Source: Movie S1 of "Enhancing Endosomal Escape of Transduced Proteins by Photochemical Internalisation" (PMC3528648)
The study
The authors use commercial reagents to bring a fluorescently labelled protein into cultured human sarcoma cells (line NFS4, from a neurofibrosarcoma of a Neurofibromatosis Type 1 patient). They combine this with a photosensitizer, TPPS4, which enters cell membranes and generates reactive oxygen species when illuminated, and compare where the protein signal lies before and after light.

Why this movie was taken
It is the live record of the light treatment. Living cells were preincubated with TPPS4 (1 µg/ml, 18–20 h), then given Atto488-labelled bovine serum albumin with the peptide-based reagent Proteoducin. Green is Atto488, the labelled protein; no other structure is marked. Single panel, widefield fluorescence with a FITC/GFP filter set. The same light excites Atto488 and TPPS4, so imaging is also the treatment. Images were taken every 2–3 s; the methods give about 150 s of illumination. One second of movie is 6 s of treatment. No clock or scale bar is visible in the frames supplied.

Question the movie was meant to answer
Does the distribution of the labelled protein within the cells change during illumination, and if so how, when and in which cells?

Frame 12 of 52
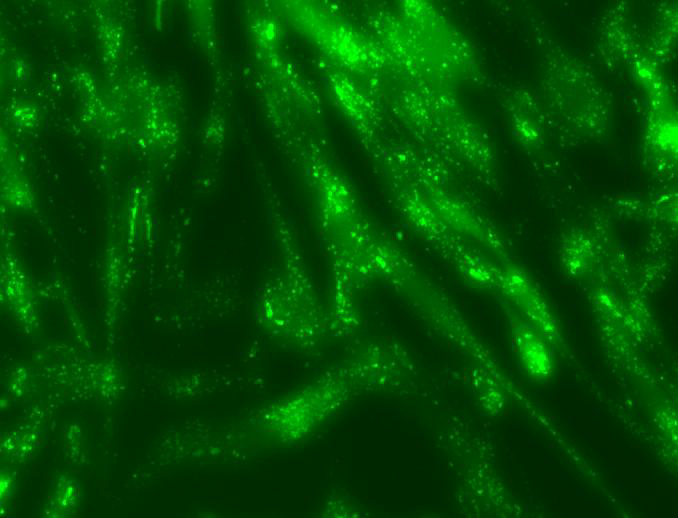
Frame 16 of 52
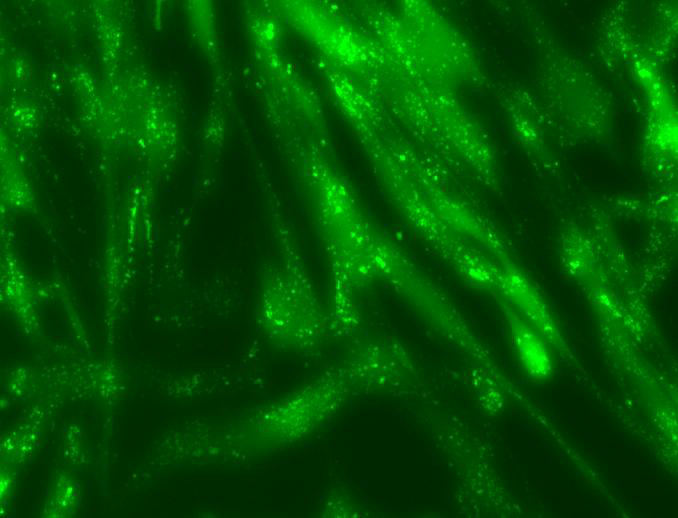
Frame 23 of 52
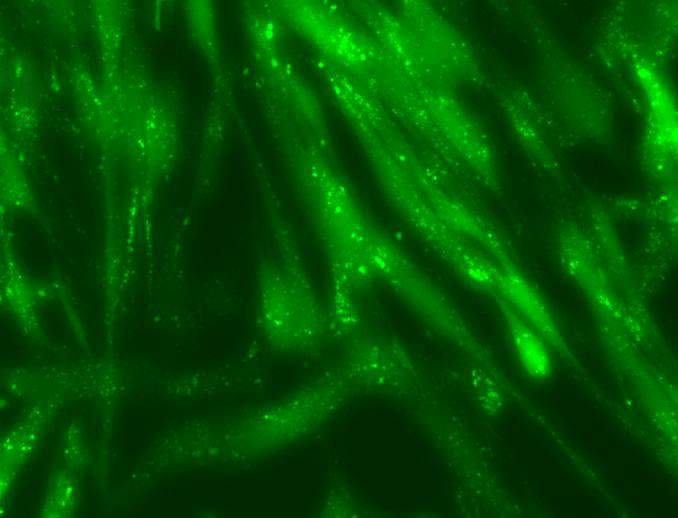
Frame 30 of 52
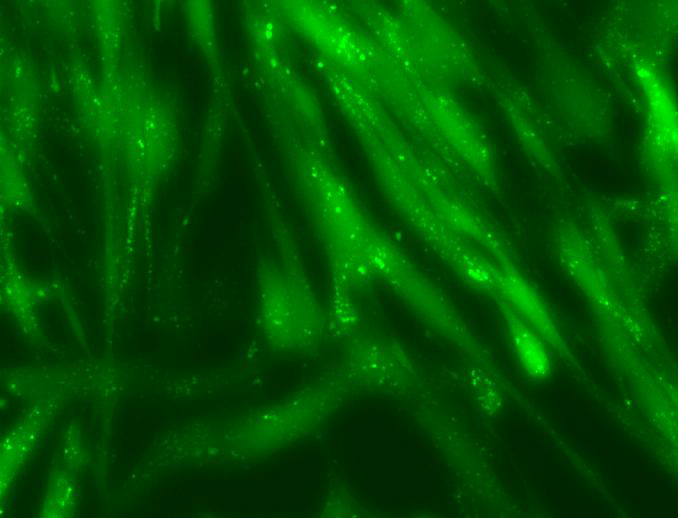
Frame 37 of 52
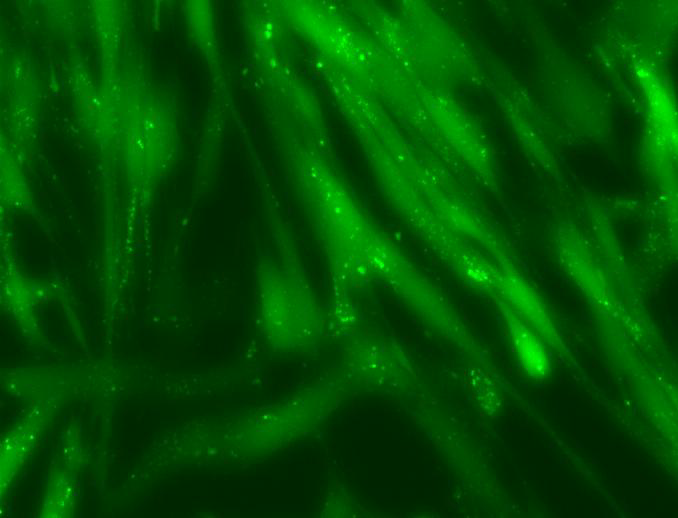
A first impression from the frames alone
Smooth nucleus-like ovals become the brightest part of filled cells within seconds of release. Seen: the upper-right oval begins as a ring of puncta around a dark centre and inverts to a filled disc by about frame 16. Several spindle-shaped, puncta-free zones flanked by puncta brighten together with, or slightly more than, the rest of the cell; no filled cell retains a dark nuclear silhouette. Established: intact albumin passes pores slowly. Inference: the cargo may be partly degraded in lysosomes before release, oxidants may open the nuclear envelope or pores, or oxidised albumin may bind nuclear contents. A thicker cell body in widefield would also look brighter. If nuclear entry is real, the delivery method reaches the nucleus without a localisation signal.

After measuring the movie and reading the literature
Two dark nucleus-like zones fill with cytoplasm
In two cells of one movie, when light bursts the vesicles holding a labelled protein, the dark zone where the nucleus should be brightens at the same moment as the rest of the cell, but the movie cannot show whether whole protein, small fragments, the light-sensitive drug or just cell thickness is responsible.

These sarcoma cells hold labelled albumin in vesicles, and light acting on a porphyrin bursts them. The reader saw dark, nucleus-like zones become the brightest part of filled cells. Whether cargo enters nuclei could not be tested: there is no nuclear marker, no confocal section after light, no volume dye and no sensitizer-only control.

The brightening is real in two clean voids of five sites measured. In the upper-right oval the dark centre rises from 14 to 57 grey levels, equals the surrounding cell at frame 12 and exceeds it from frame 13; a void in the top group does the same about three frames earlier. A third site brightens among overlapping cells, the branched cell reaches only equality, and one spindle was bright before release. It is not shown to be general: among 47 dark patches with printed values, many of them gaps between cells, seven end brighter than their surround, and that search did not list the top void. Part of the inversion is the puncta going out. Movement and saturation are negligible.

Timing says most. Raw images suggest the centre fills first, a trick of fading out-of-focus puncta. After correction, centre and periphery of both voids rise together within one frame (2-3 s), and an artificial two-frame delay is recovered. The result leans on that correction, and the oval's ratio drifts slightly. Intact albumin normally crosses nuclear pores slowly (established knowledge), so it should trail. Either what enters is small, or the barrier is open, or the light comes from cytoplasm above and below.

The oval's late profile is a smooth dome, as in an evenly filled cell thickest in the middle. An empty nucleus would need a much steeper cell, and one Figure 3 cell with a phase-visible nucleus leaves no dark silhouette after light, though that match was by eye in a pattern that had shifted. I put nuclear signal at about 60%.

What the signal is remains open. Transduction times were 20 h, leaving time for digestion. The filter set given for microscope illumination excites the porphyrin and passes its red emission, and TPPS4 leaves lysosomes on light. Against that, two reagents gave no spreading under the same treatment.

The paper displays such filling but calls it cytosolic. Light-driven spread of a small peptide through the cell and to nucleoli is published. What remains new is the equal timing with a protein cargo in two cells. The lesson is caution: diffuse light over a nucleus need not be whole protein.

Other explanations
1. Cytosol above and below a nucleus that stays empty, plus blur and thickness (about 38%). For: widefield; dome; zero lag is what this predicts. Against: needs a steep height profile; no silhouette in 1 Figure 3 cell (matched by eye).

2. Small labelled fragments or free dye entering the nucleus (about 30%). For: no lag; 20 h transduction times. Against: no gel; enzyme activity survives, though with another cargo and reagent.

3. Photosensitizer light rather than albumin (about 20%). For: the filter set given for the 150 s microscope exposure is BP436/FT460/LP470, which excites the porphyrin and whose long-pass emission admits its red light; TPPS4 moves from lysosomes to cytosol on light (PMC2362156). Against: TransPassP and TurboFect show no rise after the same treatment; the source cited for TPPS4 says cytosol, not nucleus.

4. Intact albumin crossing a light-damaged envelope or pores, or sticking to nuclear contents (about 10%). For: oxidants are made. Against: no delay from progressive damage, and the void does not gain steadily on the ring.

5. Drift, saturation or display artefact (about 2%).

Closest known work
NEAREST, opened: PMC3056768. TMR-TAT in light: within seconds many endosomes empty, the peptide spreads through the cell and collects at nucleoli, with blebbing and entry of a dead-cell dye. Same: light release, seconds, nuclear signal. Differs: small peptide that is its own sensitizer. What is left as new here: a labelled 67 kDa protein cargo with a separate sensitizer, and equal timing of void and cytoplasm in 2 cells. It cites Maiolo 2004, redistribution 'to the cytoplasm and nucleus upon laser illumination' (title only, not opened).

PMC2362156, opened: TPPS4 goes from lysosomes to cytosol after light, citing Berg 1991 (not opened). Same sensitizer, no albumin.

PMC11050357, opened: TPPS2a turns from punctate to diffuse under light; no cargo, no nuclear entry in the passages read.

PMC4685267, opened: photoinduced escape in seconds to minutes, RNA cargo, into cytosol.

PMC2375287, opened: FITC-dextran diffuse after photochemical treatment, described as cytosol.

PMC7793540 and PMC6165022, opened: no matching result in the passages returned. PMC9437005: search abstract only, pores restrict large proteins.

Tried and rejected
Nucleus leads the cytoplasm: raw gains look void-first (frame 8: +10 v +2), but this disappears after haze correction. Nucleus lags: not seen; an injected lag was recovered. Spindle at x535,y310 as a nucleus: bright before light. General filling of all dark patches: not supported, 7 of 47 printed patches end brighter than their surround, with gaps not separated. Disappearance of every silhouette: not established, 37 and 29 dark patches remain, unclassified. Drift or saturation: rejected. Searches for labelled albumin or dextran in nuclei after photochemical release: no direct match in titles or openings.

